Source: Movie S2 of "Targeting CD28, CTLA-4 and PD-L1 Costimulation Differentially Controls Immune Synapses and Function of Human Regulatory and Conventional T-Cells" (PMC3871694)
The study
The authors put human T cell clones together with the allogeneic B cells they recognise, block CD28, CTLA-4 or PD-L1 with antibodies, and measure T cell contacts, movement, calcium and function.

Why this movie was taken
It shows effector T cells (Teff, an allo-specific CD4+ CD28+ clone) with 10 µg/ml FR104, a monovalent antibody fragment that blocks CD28; Movie S1 is the matching control without antibody. Teff carry the calcium dye Fura-2 AM, displayed green in non-activated cells and red when calcium rises. The antigen-presenting cells (APCs) are unstained human EBV-transformed B lymphoblastoid cells, seen only in bright field (grey). Cells lie on poly-L-lysine-coated chambers at 37°C. Single panel, bright field with fluorescence overlaid; one image every 15 s, over 25 min according to the caption. No clock or scale bar can be seen in the two frames checked.

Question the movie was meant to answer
When CD28 is blocked, how do Teff move, do they contact APCs and for how long, and does their calcium signal change?

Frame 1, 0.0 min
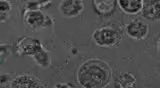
Effector T cells are about to search a field of B lymphoblastoid cells whose allogeneic MHC their receptors recognise. Normally, a crawling CD4+ T cell that binds its ligand slows, tightens LFA-1 adhesion and builds a synapse. Receptor signalling through PLCγ1 and IP3 then empties calcium stores and opens CRAC channels, and the sustained calcium rise drives NFAT. CD28, engaged by CD80/CD86 on the B cell, amplifies these signals; CTLA-4 competes for the same ligands and, in other systems, can favour motility over arrest. FR104 blocks CD28 without cross-linking it and should leave CTLA-4 free to bind, so the movie tests whether T cells without CD28 input still stop, stay and flux calcium.

At the start the system appears to be before any recorded activation. Most visible cells are unstained, rounded and granular, as expected of APCs, many with open space around them that a T cell could cross. A few on the left are elongated or pressed together, so some may be polarised, but without dye I cannot call these T cell–APC contacts. Only a faint Fura-2 signal in the non-activated range, at the left edge, marks a probable Teff with resting calcium. No cell shows the high-calcium signal; motility and contact duration cannot yet be judged.

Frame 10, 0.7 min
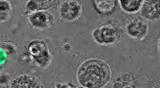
An effector T cell with resting calcium comes into view at the left edge. The faint signal seen at the start fades out by 0.5 min although the image is no dimmer, and a Fura-2-filled cell edge in the non-activated range then appears within one image step. The cell therefore probably moved into the field rather than brightening in place, and whether the first faint signal was the same cell stays open. The whole picture also brightens in this step, so the jump in intensity cannot be read as a calcium change, and the few reddish pixels at the cell's rim are too sparse to count as a rise. A small unstained profile lies against its inner side. It could be the T cell's own thin, dye-poor leading lamella or part of a neighbouring B cell, so I would not yet call this a contact.

The unstained cells are not passive targets. The elongated, lobed cell or pair nearest the T cell draws in its outer side and becomes compact within about half a minute, probably by actomyosin contraction. Most other B cells stay in place. CD28 blockade cannot be judged yet: no complete T cell track or contact has been seen.

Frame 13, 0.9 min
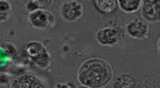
The effector T cell is beginning to explore toward the B cells while its calcium stays at rest. In a single image step its Fura-2-filled body pushes a short, narrow point into the gap facing the nearest B cell, probably by Arp2/3-driven actin growth at a new leading edge. Blurred, dye-poor material appears just ahead of and below this point. It may be the T cell's thin lamella lifted out of focus, or another cell drifting above the layer, so I cannot yet claim that the T cell touches a B cell. The small unstained profile beside the T cell stays put as the point extends past it, so it is more likely a neighbouring cell than the lamella I considered earlier.

The Fura-2 signal remains in the non-activated range. Farther away, a bilobed B cell loses its outer lobe and rounds up, probably by cortical contraction with no T cell nearby. One protrusion cannot show what CD28 blockade does.

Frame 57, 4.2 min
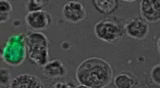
The effector T cell crawls in, touches its first B cell and keeps moving beside it without a calcium rise. It enters within about a minute, ruffles toward the B cell at 2.6 min, and by 3.1 min presses an irregular leading edge against it. By 3.7 min the T cell is smooth and round, barely touching; by 4.2 min it has backed off about half a cell width and regrown a ruffled front along the B cell's flank, where only the tip may touch. This is probably actin-driven scanning without the flattened, stable interface of a synapse.

Fura-2 stays in the non-activated range. In other T cells calcium often rises within a minute or so of receptor engagement, so signalling here is probably below threshold, though one short contact cannot implicate CD28 blockade.

The B cell is mobile too: it pushes out a broad lobe, retracts it and elongates, so B cell movement may help break the contact. The blurred material ahead of the T cell vanished by 1.4 min, so it was more likely something drifting than its lamella.

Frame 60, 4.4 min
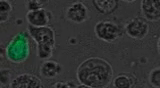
The effector T cell is following the B cell by a narrow front rather than building a synapse. In one image step its broad, ruffled front gathers into a tapered tip with a rounded rear, a polarised shape probably made by actin growth at the front and myosin contraction behind. The tip reaches toward the B cell's upper lobe, close enough that a touch is possible, while the gap along their flanks widens.

Much of that widening is the B cell's doing: it spreads its upper part against the B cell above and draws its lower end away from the small neighbour below, which rounds up. The T cell also shifts the same way, but floating particles drift similarly, so I would not count all of that shift as crawling.

Fura-2 stays in the non-activated range; its dimming matches the darker whole image. This weak, mobile encounter fits failed arrest under CD28 blockade, but could equally be ordinary scanning before recognition.

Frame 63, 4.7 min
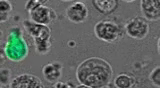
The effector T cell lets its possible tip contact go and swings its front away from the B cell, so no lasting adhesion had formed. Within one image step the tapered tip becomes a longer, necked process pointing past the B cell, with open space between them, while the rounded rear hardly moves. Because the front turns and lengthens over a nearly still body, drift alone cannot explain it. Probably actin growth was re-aimed at the front while myosin squeezed the neck. The dark, dye-poor tip is probably a thin ruffle, perhaps lifted off the glass.

The B cell is remodelling too: it draws up its lower end, narrows, and extends its upper lobe toward the space ahead of the T cell, so they could meet again.

Fura-2 stays in the non-activated range, its brightening matching the whole image. A touch this brief fits weak arrest without CD28, but also ordinary scanning before recognition.

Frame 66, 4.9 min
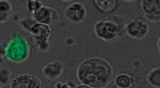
The effector T cell abandons its new front within one image step, so the process aimed past the B cell was a brief probe rather than the start of directed crawling. The neck merges into a broader, teardrop-shaped body, leaving only a short, wispy tip, while the rear stays almost where it was. Probably actin growth at the tip stalled and cortical tension drew the cytoplasm back. Some of the tip may instead have thinned or left focus, since the dimmer image hides faint edges.

The B cell is now the more strongly polarised partner. Its upper lobe spreads into a broad, low-contrast sheet across the space ahead of the T cell, while its lower end narrows to a rounded knob, resembling a lamella and a uropod. Even so, a gap still separates the two cell bodies, and no synapse-like interface is visible.

Fura-2 remains in the non-activated range, dimming with the whole image. Without clear contact, this retraction says little about CD28 blockade.

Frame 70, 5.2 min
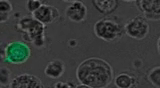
The effector T cell loses its front altogether and rounds up, while the B cell becomes the one that moves. Within one image step the T cell's wispy tip disappears, leaving a smooth, nearly spherical body and a small dye-filled nub on the side away from the B cell. The nub could be a retracting tail, a bleb or a new front; its fate will tell. Probably front actin collapsed and cortical myosin tension took over. This is not the flattened rounding of synapse-mediated arrest.

The B cell's granular cytoplasm flows into the sheet it had spread ahead of the T cell, and its narrow rear knob follows, supporting the lamella-and-uropod reading. Its shift is larger than nearby drift and runs the opposite way, so this is probably true crawling. It also shows a pale lobe facing the T cell, with a narrow gap remaining.

Fura-2 stays in the non-activated range. The faint warm tint over the B cell is too weak to read as calcium.

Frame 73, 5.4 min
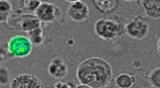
The effector T cell resumes moving, pulling in its tail and shifting toward the B cell by about a quarter of its diameter in one image step. The nub lay on the side it leaves behind and has now gone, so it was probably a retracting tail rather than a new front. Nearby cells and particles shift less and in mixed directions, so probably rear myosin contraction, not drift alone, moved the body. It still shows no obvious lamella.

The B cell spreads a broad, clear lamella across the T cell's path, with its granular cytoplasm and rear knob trailing. The T cell now lies almost against the B cell's rear and underside; a touch is possible, but no flattened interface marks a synapse.

Fura-2 stays mostly in the non-activated range. One small patch inside the T cell shifts slightly toward the high-calcium signal, but it is blocky and appears as the whole image brightens, so I would not call it a calcium rise.

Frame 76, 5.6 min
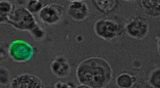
The effector T cell and the B cell part again, ending their possible touch before any synapse forms. Open space now separates them: the T cell shifts about a quarter of its diameter away while the B cell pulls its rear up in the opposite direction. The T cell becomes slightly oval, with a tiny dye-poor bump on its far-inner side that may be a new ruffle. Without a clear lamella, and with a free particle drifting even farther in another direction, I would not call its whole shift active crawling.

The B cell is clearly translocating its contents: granular cytoplasm fills the area of its former clear lamella, and the dark knob trails on a tapered neck, like a uropod drawn in by myosin contraction.

The T cell's Fura-2 stays in the non-activated range. The warmer patch has gone, supporting its dismissal as a calcium rise. Easy separation fits weak adhesion under CD28 blockade, but B cell movement or unproductive scanning could explain it equally well.

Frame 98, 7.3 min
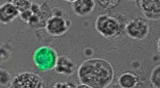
The effector T cell resolves into clear crawling, leaves the first B cell behind and reaches a new partner. By 5.9 min it has polarised, with the dye-poor bump noted earlier now lying at the tip of a tapered front, so it probably was a new ruffle. It advances about 0.7 of its diameter by 6.2 min, far more than neighbouring cells shift, and turns its front toward a small granular cell, the neighbour that had rounded up near the first B cell. It touches that cell at about 6.5 min, extends briefly across its top at 6.8 min, then rounds up and stays beside it through 7.3 min, its net advance nearly stopped.

The small cell was already shifting away, by about a third of a T cell diameter in the minute before contact, and comes to rest within a step or two of being touched. Its movement therefore need not be pushing by the T cell. It could be a B cell or a dying cell, so this may not be antigen recognition. The slowing may reflect early adhesion, but the rounded T cell shows no broad synapse.

Fura-2 stays in the non-activated range after nearly a minute of apparent contact; it brightens with the whole image. Arrest without calcium signalling would be compatible with CD28 blockade, but equally with a non-stimulatory partner.

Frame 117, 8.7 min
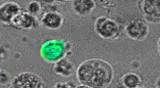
The effector T cell ends its pause and crawls around its small partner, so the arrest that seemed possible earlier was not stable. It stays round for a step or two, then raises small dye-poor ruffles at about 8.0 min. By 8.5 min it has drawn out a tapered front pointing away from the partner, which blunts again by 8.7 min. Its body advances roughly half a diameter while the partner barely moves, probably through front actin growth and rear myosin contraction. The two cells still seem to touch at the T cell's lower edge, but without a broad synapse.

Apparent contact now spans about two minutes, yet Fura-2 stays in the non-activated range. The slightly warmer rim at 8.0 min lies at the trailing edge and fades, so it is probably motion between the dye's paired exposures. A drifting particle lodges against the T cell's flank, also without a calcium response.

Continued scanning fits CD28 blockade, but the partner may not be a competent APC.

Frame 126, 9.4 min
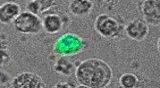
The effector T cell breaks its contact with the small partner and crawls off, ending a loose association of about two and a half minutes without a stable synapse. After no visible change at first, it tapers by 9.0 min and then sends a narrow, dye-filled process into open space. By 9.4 min the body has followed, the process has shortened to a small dye-poor tip, and the rear is pulled into a point. This is probably one crawl cycle: actin growth extends the front, then myosin contraction brings up the body. The T cell gains about three-quarters of its diameter while the partner stays put. One free particle drifts the same way, so flow may contribute, but the ordered shape changes argue for crawling.

Some of the dark material I called a lodged particle was probably the T cell's own ruffle, since the process grew out there.

Fura-2 stays in the non-activated range; a dim patch inside is not a shift toward high calcium. Easy release fits weak arrest under CD28 blockade, or a non-stimulatory partner.

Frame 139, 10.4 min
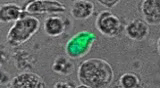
The effector T cell keeps searching by re-aiming its front over a slowly advancing body, and commits to no partner. It rounds up at 9.7 min. By 9.9 min it has raised a ruffle roughly perpendicular to its former heading, which by 10.2 min is a dye-filled, tapered process. By 10.4 min this has shortened and hooked back toward a gap between B cells, while the body has gained about half a diameter. Probably competing actin fronts replace one another while myosin contraction draws up the rounded rear. The T cell passes close to the large B cell below, perhaps grazing it at 9.9–10.2 min, but then a gap opens and no synapse-like interface forms.

Fura-2 stays in the non-activated range; duller patches probably mark the nucleus or thickness.

B cells nearby also remodel without T cell contact: one stretches from a round shape, another slides in elongated and gathers near its neighbours, probably LFA-1-dependent clustering, as is known for EBV-transformed lines. Unarrested search fits CD28 blockade, but only the control movie can separate it from ordinary scanning.

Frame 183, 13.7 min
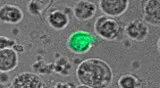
The effector T cell keeps probing but stops making progress. Over three minutes its body wanders up to about half a diameter and ends close to where it began. The hooked front is already blunted by 10.9 min; small dye-poor ruffles then arise in turn on other sides, probably competing Arp2/3-driven fronts, none of which lasts long enough to set a heading. The T cell comes near the large B cell at about 11.5 min, then withdraws. By 13.7 min a new, broad process reaches toward another B cell and may touch its edge, but the rounded body stays back and no flattened synapse forms. This is stalled search rather than antigen-induced arrest.

Fura-2 stays in the non-activated range; reddish specks sit only at moving edges.

The B cell cluster I attributed to LFA-1 adhesion comes apart: one member rounds up trailing a long tail, another moves away, so that clustering was transient. Weak contact without calcium still fits CD28 blockade, but does not prove it.

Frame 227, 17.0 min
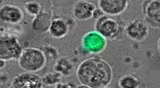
The effector T cell reaches the B cell it was probing, lets go, then returns and settles against it, still without a visible calcium rise. The process of 13.7 min broadens toward the B cell at 13.9 min but has withdrawn by 14.2 min. By 14.4 min the T cell has swung a long, tapered front roughly the opposite way, away from this B cell, then abandons that too and by 14.8 min reaches the B cell's edge with a broad front. Probably rival actin fronts compete, and the earlier probe did not commit the cell to this partner. By 15.4 min the T cell has rounded and backed off, keeping only a small ruffle. It then shifts about 0.6 of its diameter toward the B cell, touching it by 16.5 min and still at 17.0 min.

The first approach was front-led and probably active crawling. During the second a small dye-filled ruffle rises beside the B cell at about 16.0 min, so crawling probably contributes, but a B cell and debris to the left shift the same way, so flow may help. A dim projection opposite the contact may be a retracting tail or a new ruffle.

Fura-2 stays in the non-activated range after at least half a minute of renewed contact. The outline stays nearly circular and shows no broad, flattened synapse, but this contact is still too young to call a failed arrest under CD28 blockade.

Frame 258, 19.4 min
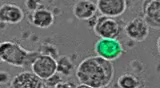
The effector T cell now holds its longest contact so far, but slides along the B cell instead of locking onto it, and its calcium stays at rest. For about a minute and a half its body barely moves; the dim projection opposite the contact fills with dye, becomes ragged and is gone by 18.2 min, so it was probably a tail being retracted. From 18.6 min the T cell travels about 0.6 of its diameter around the B cell's underside, ending between it and the large B cell, apparently touching both. A small point now projects beyond them, probably a new ruffle. Both partners stay put, so this is probably crawling.

After nearly three minutes of apparent contact, Fura-2 remains in the non-activated range; a warm rim at 17.4 min fades. Mobile, calcium-silent contact fits CD28 blockade, but also weak recognition of this partner.

Elsewhere, a granular B cell raises a clear lobe, loses it, then reaches a broad process toward its neighbour, which shifts away, so B cells keep remodelling without T cell help.

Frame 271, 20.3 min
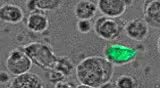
The effector T cell turns its small ruffle into a leading edge and crawls out from between the two B cells, ending its longest contact without a visible calcium rise. By 19.7 min several dye-poor ruffles fringe the side where the point projected, supporting its reading as a new front. The body then elongates behind them, and by 20.3 min it tapers into a teardrop and has advanced about 0.6 of its diameter. Both partners stay put, so this is probably actin-driven crawling with rear contraction. A gap now separates it from the upper B cell after roughly three and a half minutes of apparent contact; its rear may still graze the large one.

Fura-2 stays in the non-activated range. Release without a visible tether fits weak, non-arresting adhesion under CD28 blockade, though poor recognition remains possible.

Across the field, an elongated B cell and its round neighbour rapidly rearrange. They change too much between images to tell which moved where, but at least one is strongly motile without T cell contact.

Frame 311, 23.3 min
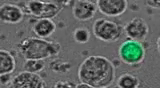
The effector T cell fails to turn its new front into a journey: it collapses the front, rounds up and lets the large B cell go, with calcium still at rest. The front first stretches into a narrow, dye-filled point at 20.9 min, but the rear stays against the large B cell and the body only slides about a third of a diameter along its flank. The point shortens by 21.3 min, and by 21.8 min the T cell is smooth and round, probably because front actin stalled and cortical myosin tension took over. A gap is clear by 22.4 min, after about two and a half minutes of apparent contact.

Between 22.4 and 23.3 min the T cell shifts by about 0.4 of its diameter toward the granular B cell above, nearly touching it. Without a visible front, this may be passive displacement, although nearby cells shift differently.

Fura-2 stays in the non-activated range, so this rounding is not visible activation. It again fits weak adhesion under CD28 blockade, or poor recognition.

Two B cells across the field repeatedly extend and withdraw thin processes, so the culture still supports vigorous motility.

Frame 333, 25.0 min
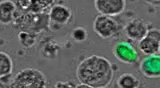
The effector T cell stays round and quiet below the granular B cell, shifting sideways by about 0.4 of its diameter, until another cell pushes in, and the encounter ends without a calcium rise. At 24.3–24.5 min its upper edge becomes ragged and dye-rich as a pale, unstained lobe arrives. By 24.7 min that edge lies flattened beneath the arriving cell, probably a B cell, and the two still touch at 24.8 min. This is the broadest interface so far, but compression or ruffling could produce it as well as a young synapse. By 25.0 min a narrow gap separates them: the T cell has been displaced out toward the field edge ahead of the arriving cell.

At 24.8 min a second, smaller, elongated Teff appears about a diameter away. The round cell moves in short, continuous steps and keeps its tint, so it is probably the original. The newcomer was nowhere in the field one step earlier, so it was probably carried or dropped into focus rather than crawling in. Both cells stay in the non-activated range.

On the far side, the elongated B cell moves over a body length and spreads, too fast to exclude flow.

Across the movie, contacts were mostly brief or mobile and calcium-silent, consistent with CD28 blockade, but one cell's behaviour cannot establish cause.

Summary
A CD4+ T cell crawls by actin-driven fronts and myosin-driven rear contraction. Normally, strong receptor and CD28 signals tighten adhesion, build a synapse and sustain calcium. Here one Teff was followed almost throughout, with CD28 blocked. It came into view at 0.7 min and touched a moving B cell intermittently from about 3.1 to 5.4 min, until they separated. It then crawled to a small granular cell, staying in apparent contact from 6.5 to about 9 min. From 9.4 to 13.7 min it searched by making and abandoning fronts, eventually losing progress. It turned away from another B cell at 14.4 min, reached it at about 14.8 min, let go, returned by 16.5 min, and slid between it and the large B cell. It released the first by 20.3 min and the second by 22.4 min. From about 24.3 to 24.8 min another cell, probably a B cell, pressed against it and then separated; a second Teff appeared at 24.8 min. No calcium rise was visible; B cells remodelled throughout.

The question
Largely yes for this cell, but cause needs replicates. The Teff stayed motile, alternating crawling with round pauses, and advanced more than five diameters net between 5 and 24.4 min. It contacted probable APCs for a single image step up to about three and a half minutes, without a clear stable synapse; 24.7–24.8 min is the ambiguous exception. Its high-to-low calcium display ratio stayed between 0.16 and 0.29. In the control, Movie S1, the Teff settles on one B cell at about 4.3 min, shifts less than one diameter in the remaining 20 min, and repeatedly shows high calcium, with ratios up to 2.3. The contrast fits failed arrest and weak signalling under CD28 blockade. Limits: essentially one T cell per movie, some touches may be overlap, partner recognition is unknown, brief or small calcium signals could be missed, and display settings may differ between movies.

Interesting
1. B cells may help end contacts. From 4.4 to 5.6 min the first B cell formed a probable lamella and uropod, then pulled away as the T cell separated. Its movement is fairly certain; its role in release is a guess. In another system, about half of motile targets broke contact with CD8+ T cells and escaped, and immobilising targets improved killing [PMC3923750]. Test by immobilising APCs, or inhibiting only their actin, and measuring dwell time with and without FR104.

2. The T cell repeatedly replaced its fronts without holding a heading (9.7–14.8 min). CTLA-4 signalling is proposed to reverse the stop signal [PMC6277866]. In Movie S3, with CTLA-4 also blocked, the Teff shifts less than one diameter after about 5 min, held against one B cell without high calcium. This suggests that CTLA-4 drives the motility, while calcium needs CD28; poor traction on poly-L-lysine remains possible. Test with an F-actin reporter, many cells per condition, and ICAM-1-coated glass.

3. The T cell lingered about two and a half minutes beside a small, granular cell (7.3 min); irregular granular material lay nearby at 13.7 min. The partner may have been dying, making this contact a poor test of antigen recognition. I am moderately unsure. Test with annexin V, a viability dye and a B cell label, scoring live APCs separately.

